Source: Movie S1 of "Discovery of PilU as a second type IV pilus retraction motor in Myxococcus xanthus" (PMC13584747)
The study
M. xanthus is a rod-shaped soil bacterium with two motility systems: gliding (A-motility) and social (S-) motility, which uses type IV pili that extend, attach and retract. The authors delete genes for PilT and PilT-like ATPases and test the effect on S-motility, with and without calcium.

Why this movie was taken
It is the parent-strain control (DK1217, aglQ1, lacking A-motility, pilus genes intact) for comparison with pilus-gene deletion mutants filmed in the same way. Cells from mid-log culture were spotted on a 0.5% agar pad in 0.5% CTT with 2 mM CaCl2 and kept at 33°C for 1 h before imaging with a 60x oil objective. Single panel, transmitted light (the frame label appears to read IX-PH3, phase contrast), no fluorescent marker; cells are dark rods. The caption gives 30 min at 16 s per frame, but the printed clock seems to run from about 0:23 to 43:35 (min:s) over 108 frames, about 24 s per frame. Scale bar 20 µm.

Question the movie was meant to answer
Do individual cells of this strain move on the agar surface under these conditions, and if so, how many and in what manner?

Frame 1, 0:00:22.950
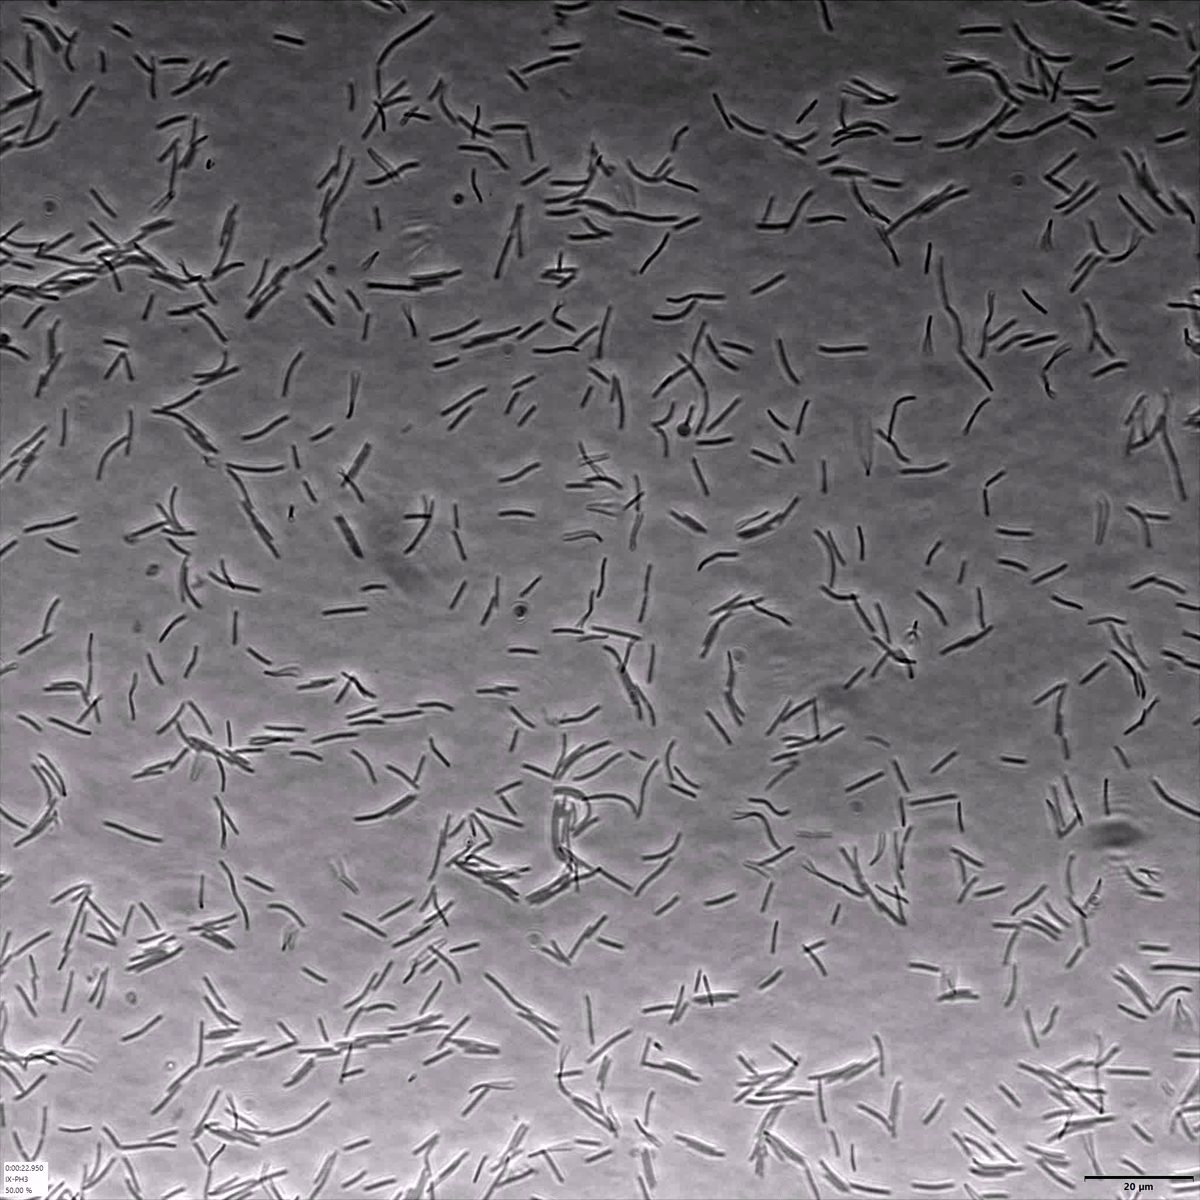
These rods are *M. xanthus* cells in which pilus-driven S-motility is the only known engine left, because the aglQ1 mutation disables a component of the gliding motor. In wild-type work, PilB powers extension of type IV pili from the leading pole. The tips bind the substrate or exopolysaccharide, often on neighbouring cells, and PilT-powered retraction hauls the cell forward. Reversal switches the active pole. Pili are too thin to see in phase contrast, so displacement along the long axis must serve as the readout. The movie asks whether this parent strain, with pilus genes intact and calcium present, moves as single cells or mainly in contact groups, setting the baseline for the deletion mutants.

After an hour on soft agar, the population is sparse and only loosely organised. Several hundred rods, mostly about 5–8 µm long, lie singly, in end-to-end or side-by-side chains, and in small crossed clusters, with much bare agar between them. Isolated cells and contacting cells can therefore be compared in one field. The chains could reflect earlier S-motility, growth and division, or settling of the spot. A few cells show faint doubled outlines, probably loosely held rods shifting during capture, but one frame cannot establish motility.

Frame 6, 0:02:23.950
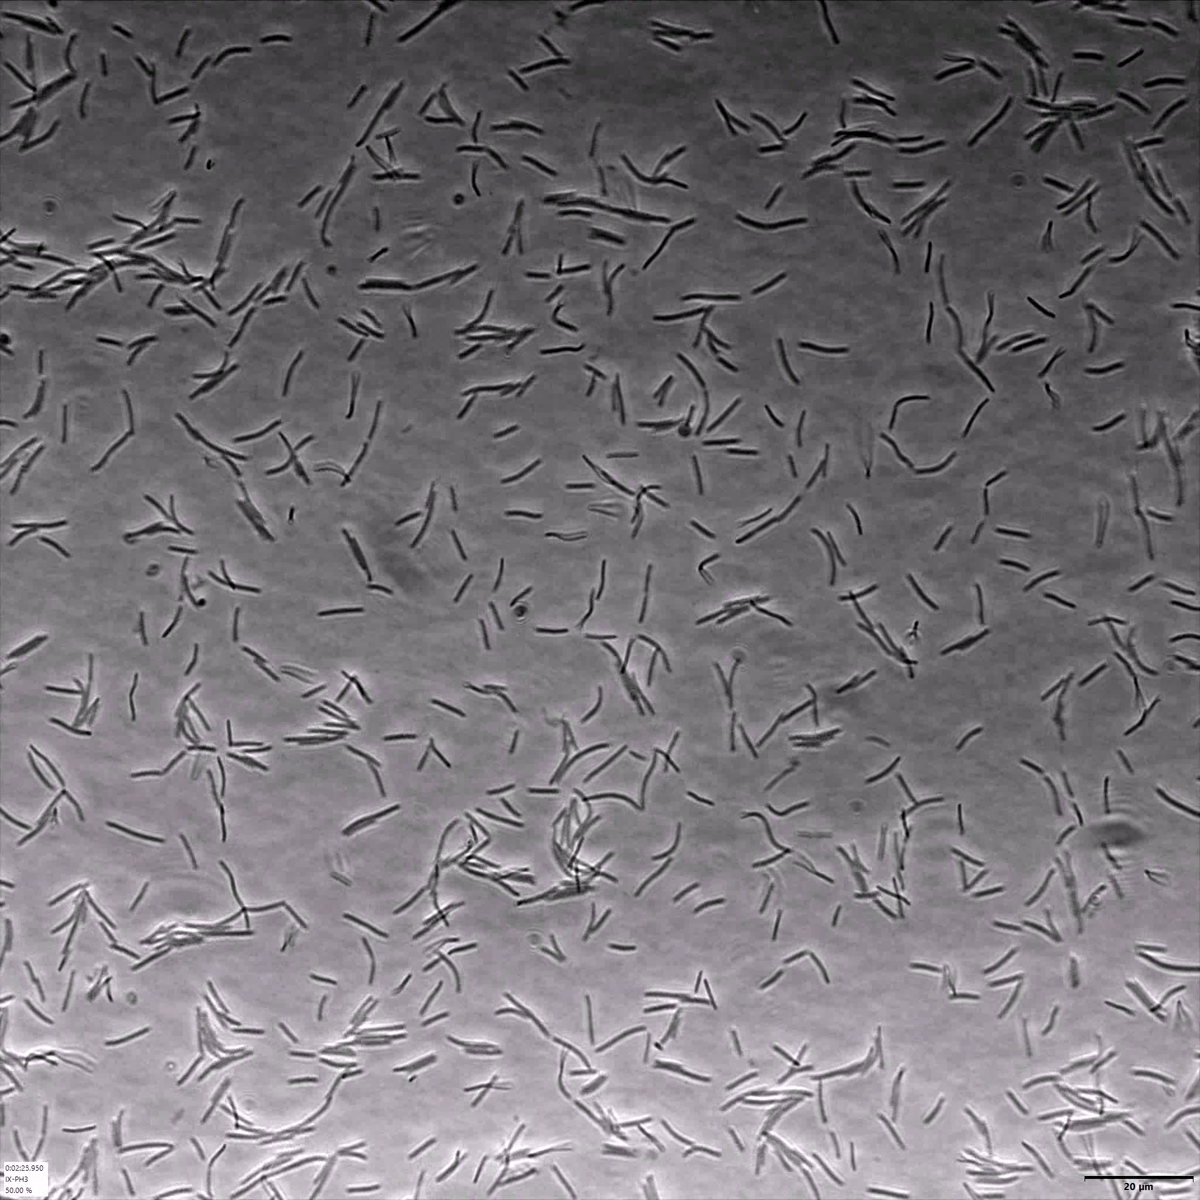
Many of these cells are actively moving, and S-motility is clearly working in the parent strain. Within about two minutes, numerous rods relocate by one or more cell lengths while immediate neighbours stay put, and different cells head in different directions. Flow or stage drift would carry them together, and growth is far too slow to explain this. With the gliding motor disabled, type IV pilus retraction is the likely engine, though no pili are visible.

Movement keeps remaking contacts. One loose end-to-end chain draws together into a compact bundle, a longer chain splits into a fan-shaped group and a second bundle, and rods gather into a star-like cluster. Pili gripping exopolysaccharide or neighbouring cells could pull cells together this way. Some rods also shift with no neighbour touching them, so contact is probably not strictly required, although pili may reach nearby cells. Other isolated rods remain still, and the doubled rods stay in place, consistent with cells wobbling while tethered.

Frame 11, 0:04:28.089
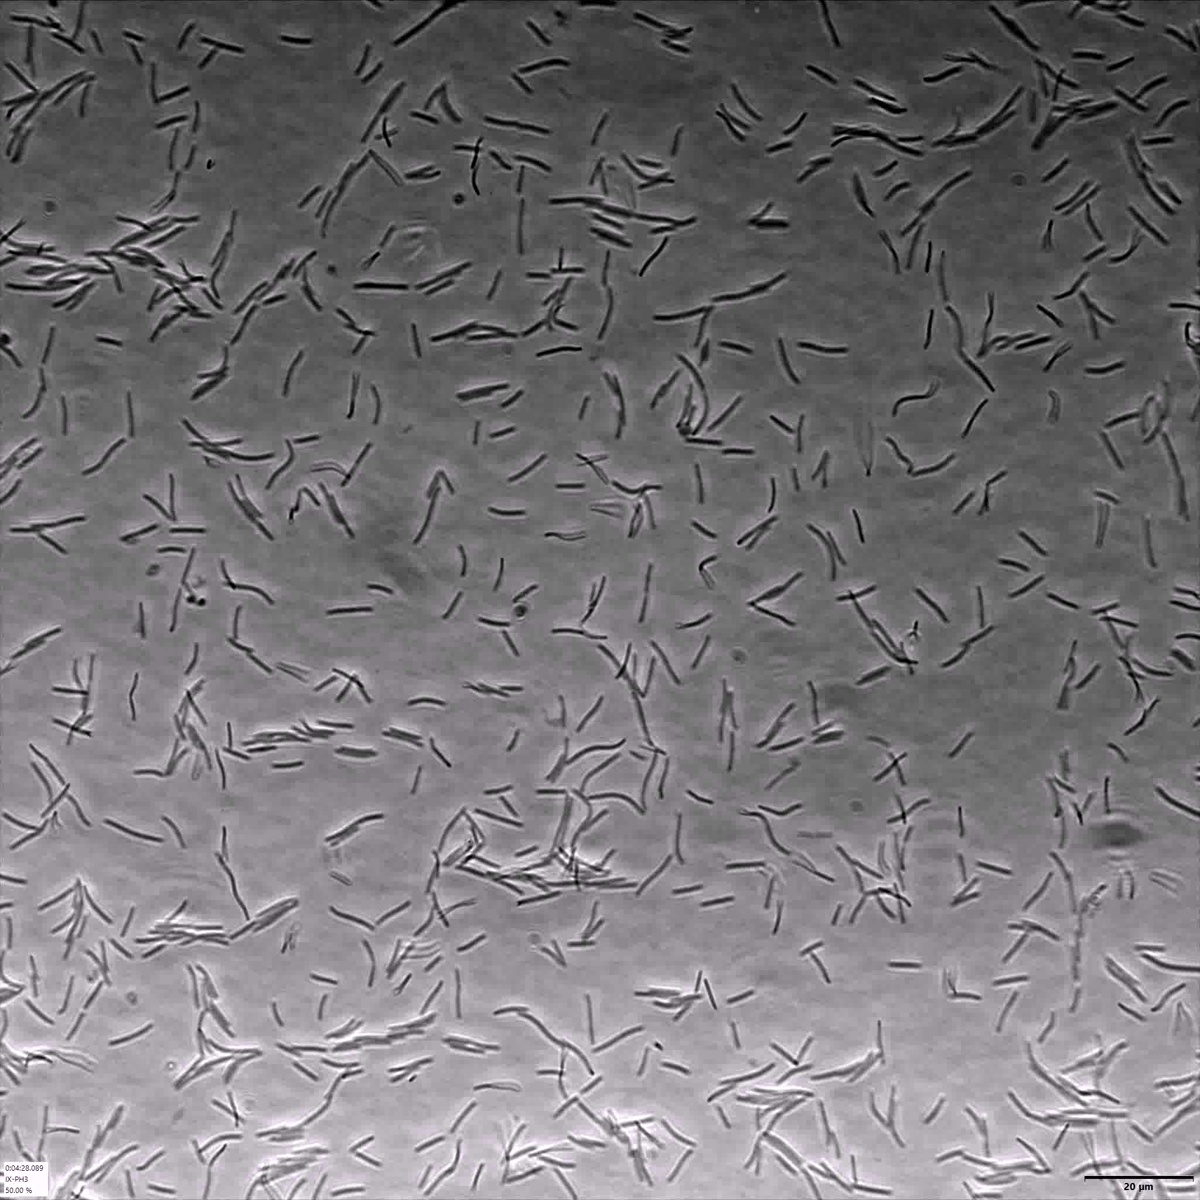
S-motility continues, and its main effect over these two minutes is to rearrange groups. A compact stack of side-by-side rods slides apart along its long axis into a loose file two or three times as long, with cells leaving at both ends. The star-like cluster from the last note also opens, and some of its rods join a curved stream beside it. Elsewhere, separate rods close their gaps to form end-to-end chains. Contacts are therefore short-lived, lasting minutes, rather than permanent aggregation. Cells probably pull on exopolysaccharide or neighbours ahead of them, and low contact friction along their flanks could let aligned rods slip past one another.

The progress is stepwise and patchy: displacements are roughly one or two cell lengths, while several isolated rods have not moved at all. That fits pili needing a nearby anchor, but unequal pilus activity or adhesion to the agar could also explain it. Pole reversals cannot be confirmed at this frame spacing.

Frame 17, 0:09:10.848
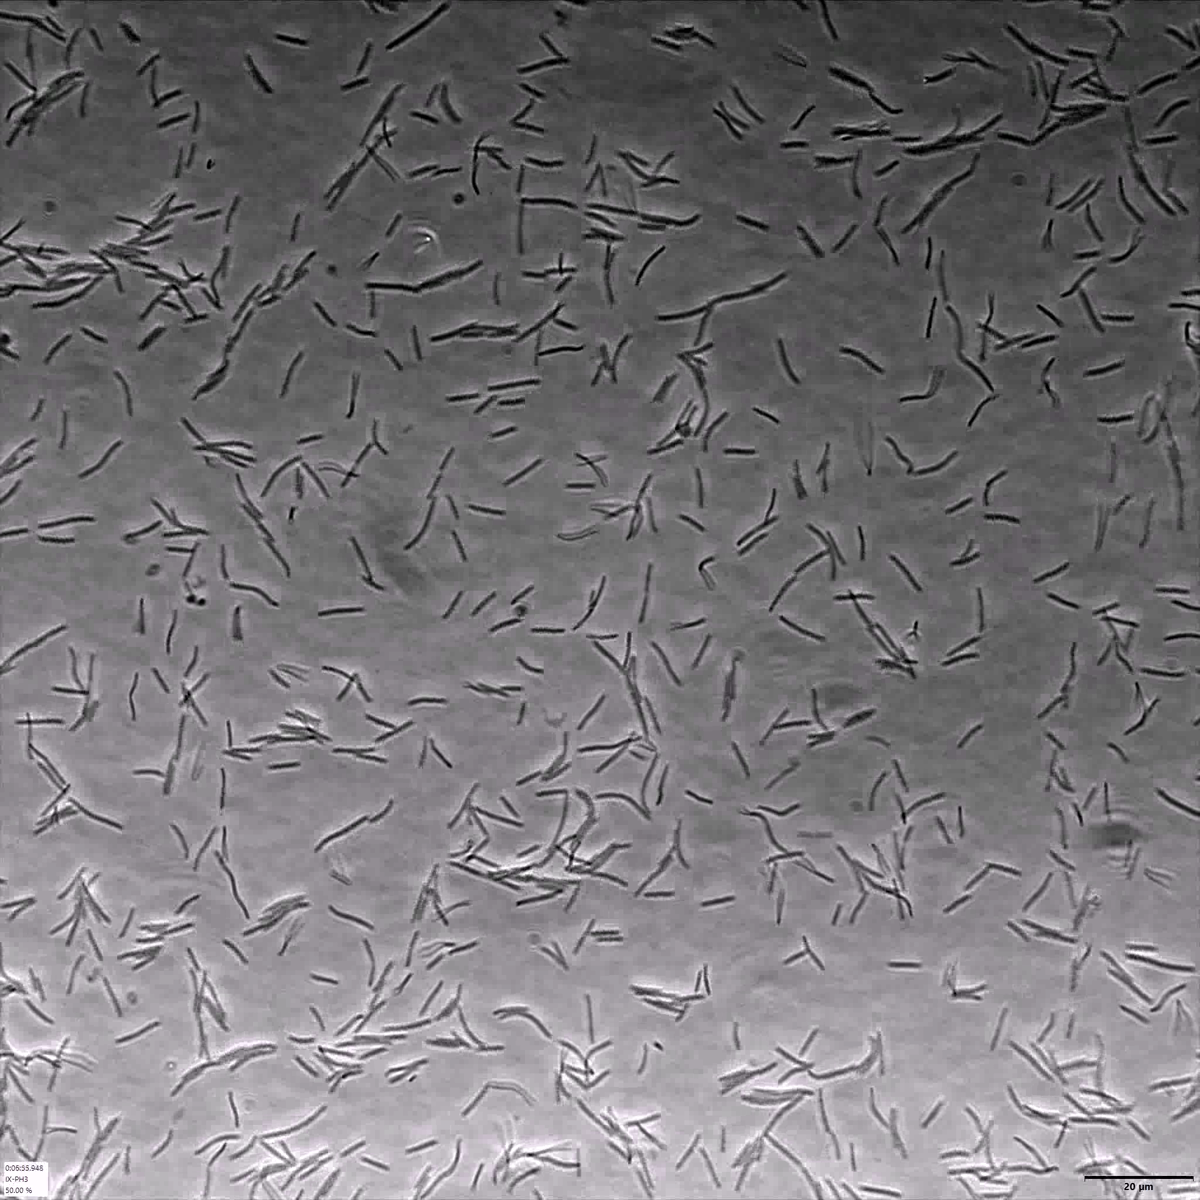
S-motility keeps dispersing and rebuilding groups, with no clear net gathering over about two and a half minutes (the printed clock appears to read about 6:56). A side-by-side stack loses its link to the neighbouring bundle and breaks into shorter parallel sets. A compact pair holds still for most of the interval, then slides apart along its long axis into an end-to-end file. This burst-like start could reflect pili catching an anchor after failed attempts, although pili are not visible.

One rod lying apart moves roughly 7 µm lengthwise, first gradually and then into end contact with a nearby cluster. This strengthens the case that single cells can move without touching another, perhaps drawn by pili reaching the cluster or its exopolysaccharide. Yet a branched chain and a long file barely change despite their contacts, so contact alone does not guarantee movement. Strong adhesion, opposing pulls or inactive pili could hold these cells.

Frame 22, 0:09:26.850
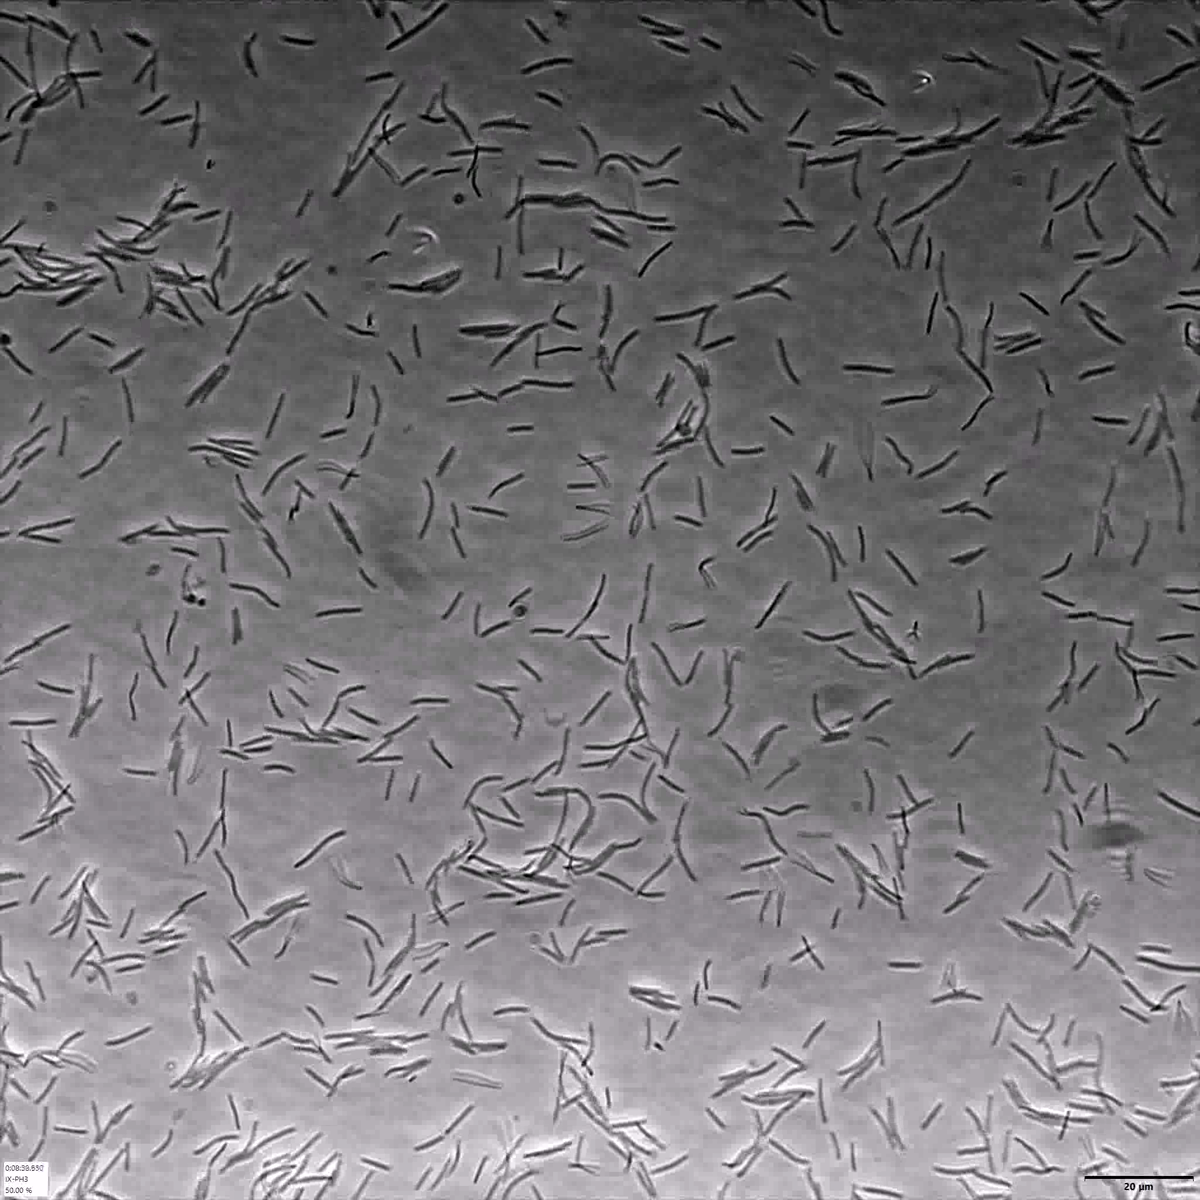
S-motility now frees cells from groups as readily as it brings them together. Over about two minutes (the printed clock reads about 8:58), two overlapping rods separate early: one stays almost fixed, while its partner moves a few micrometres away across bare agar and ends up roughly parallel to another rod without touching it. Pili were probably pulling only one partner, but their anchor cannot be identified.

Groups remodel in a similar way. A diagonal stack slides open into a long file that nearly bridges the gap to the neighbouring group, while rods linking it to the cluster above break into shorter sets. The branched chain that held still earlier now splits, so its pause was not permanent jamming or pilus loss. Elsewhere a long chain contracts into a compact stack. These opposite outcomes fit locally directed pulling rather than general attraction. Several isolated rods remain in place, so activity or access to anchors is still uneven.

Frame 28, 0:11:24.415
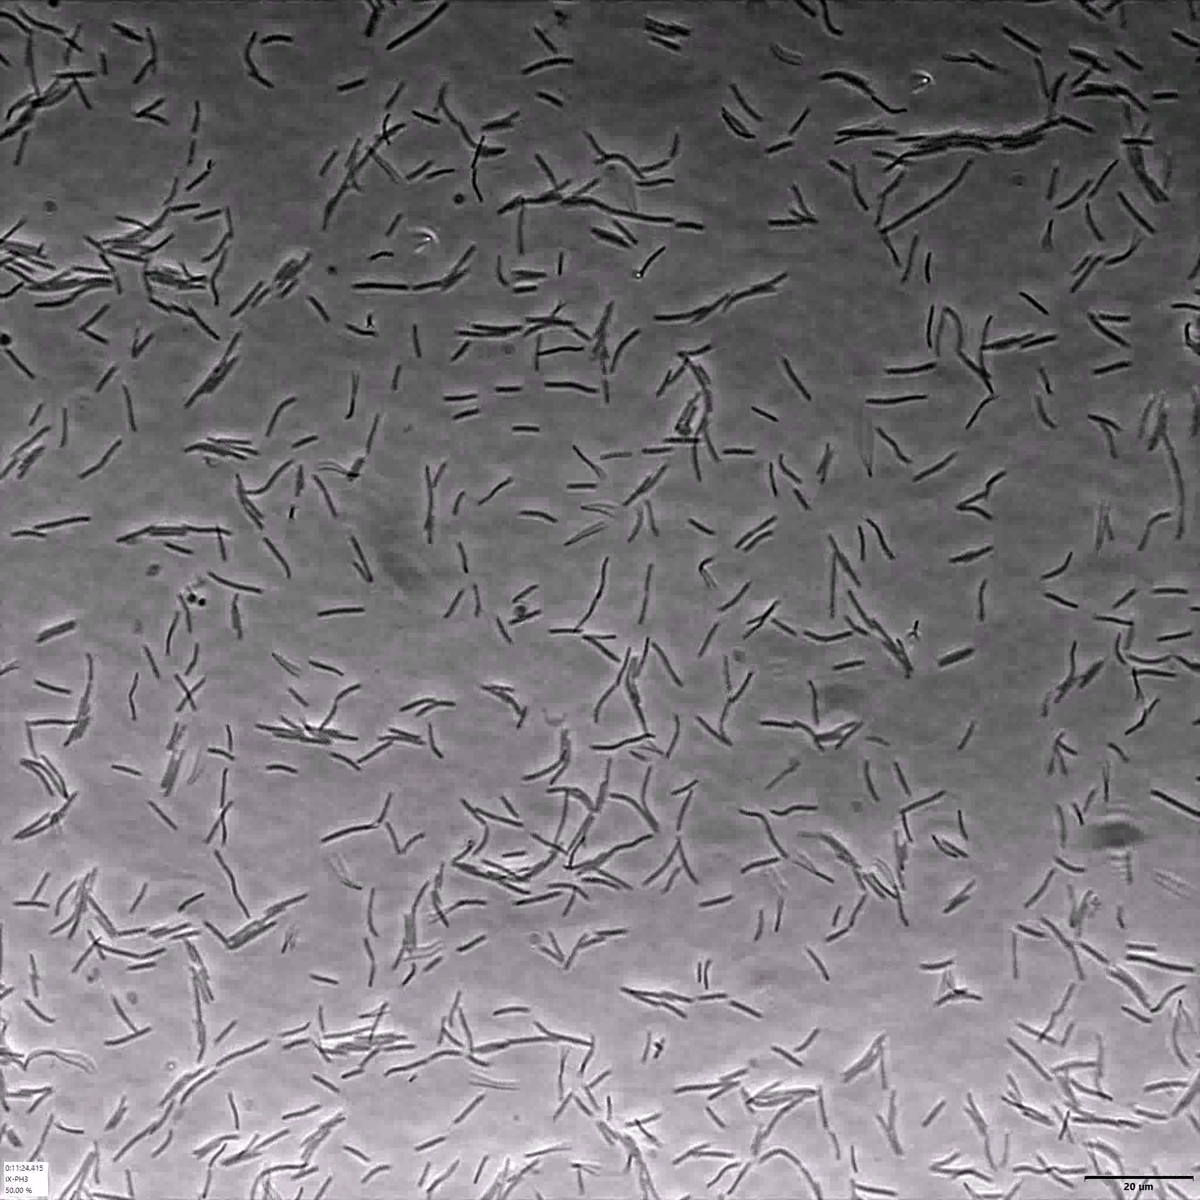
S-motility is now linking neighbouring groups into longer files, a shift from the last interval's mix of joining and splitting. At the upper right, two adjacent bundles touch, part again for about 50 s and then rejoin as an almost continuous stream about 45 µm long, so this link forms by repeated contact rather than in one step. At the lower left, a star-like cluster, a small stack and a larger bundle become almost continuous through near end-to-end contacts, while a stack below them slides open into a file. Pili at the cell poles probably pull rods toward the cells or exopolysaccharide ahead, which would favour such alignment.

Two parallel rods that lay apart first glide the same way at nearly constant spacing. One then meets the tip of a longer rod, which has itself advanced about 6 µm. The other carries on, about 12 µm in all, and forms a V with a third rod that has come roughly 5 µm the opposite way; all end as a branched group. Cells converging across bare agar from opposite sides argue against flow and fit each being pulled separately. Joining is not universal: near the centre-right, rods leave the end of a bundle, and several isolated cells remain stationary.

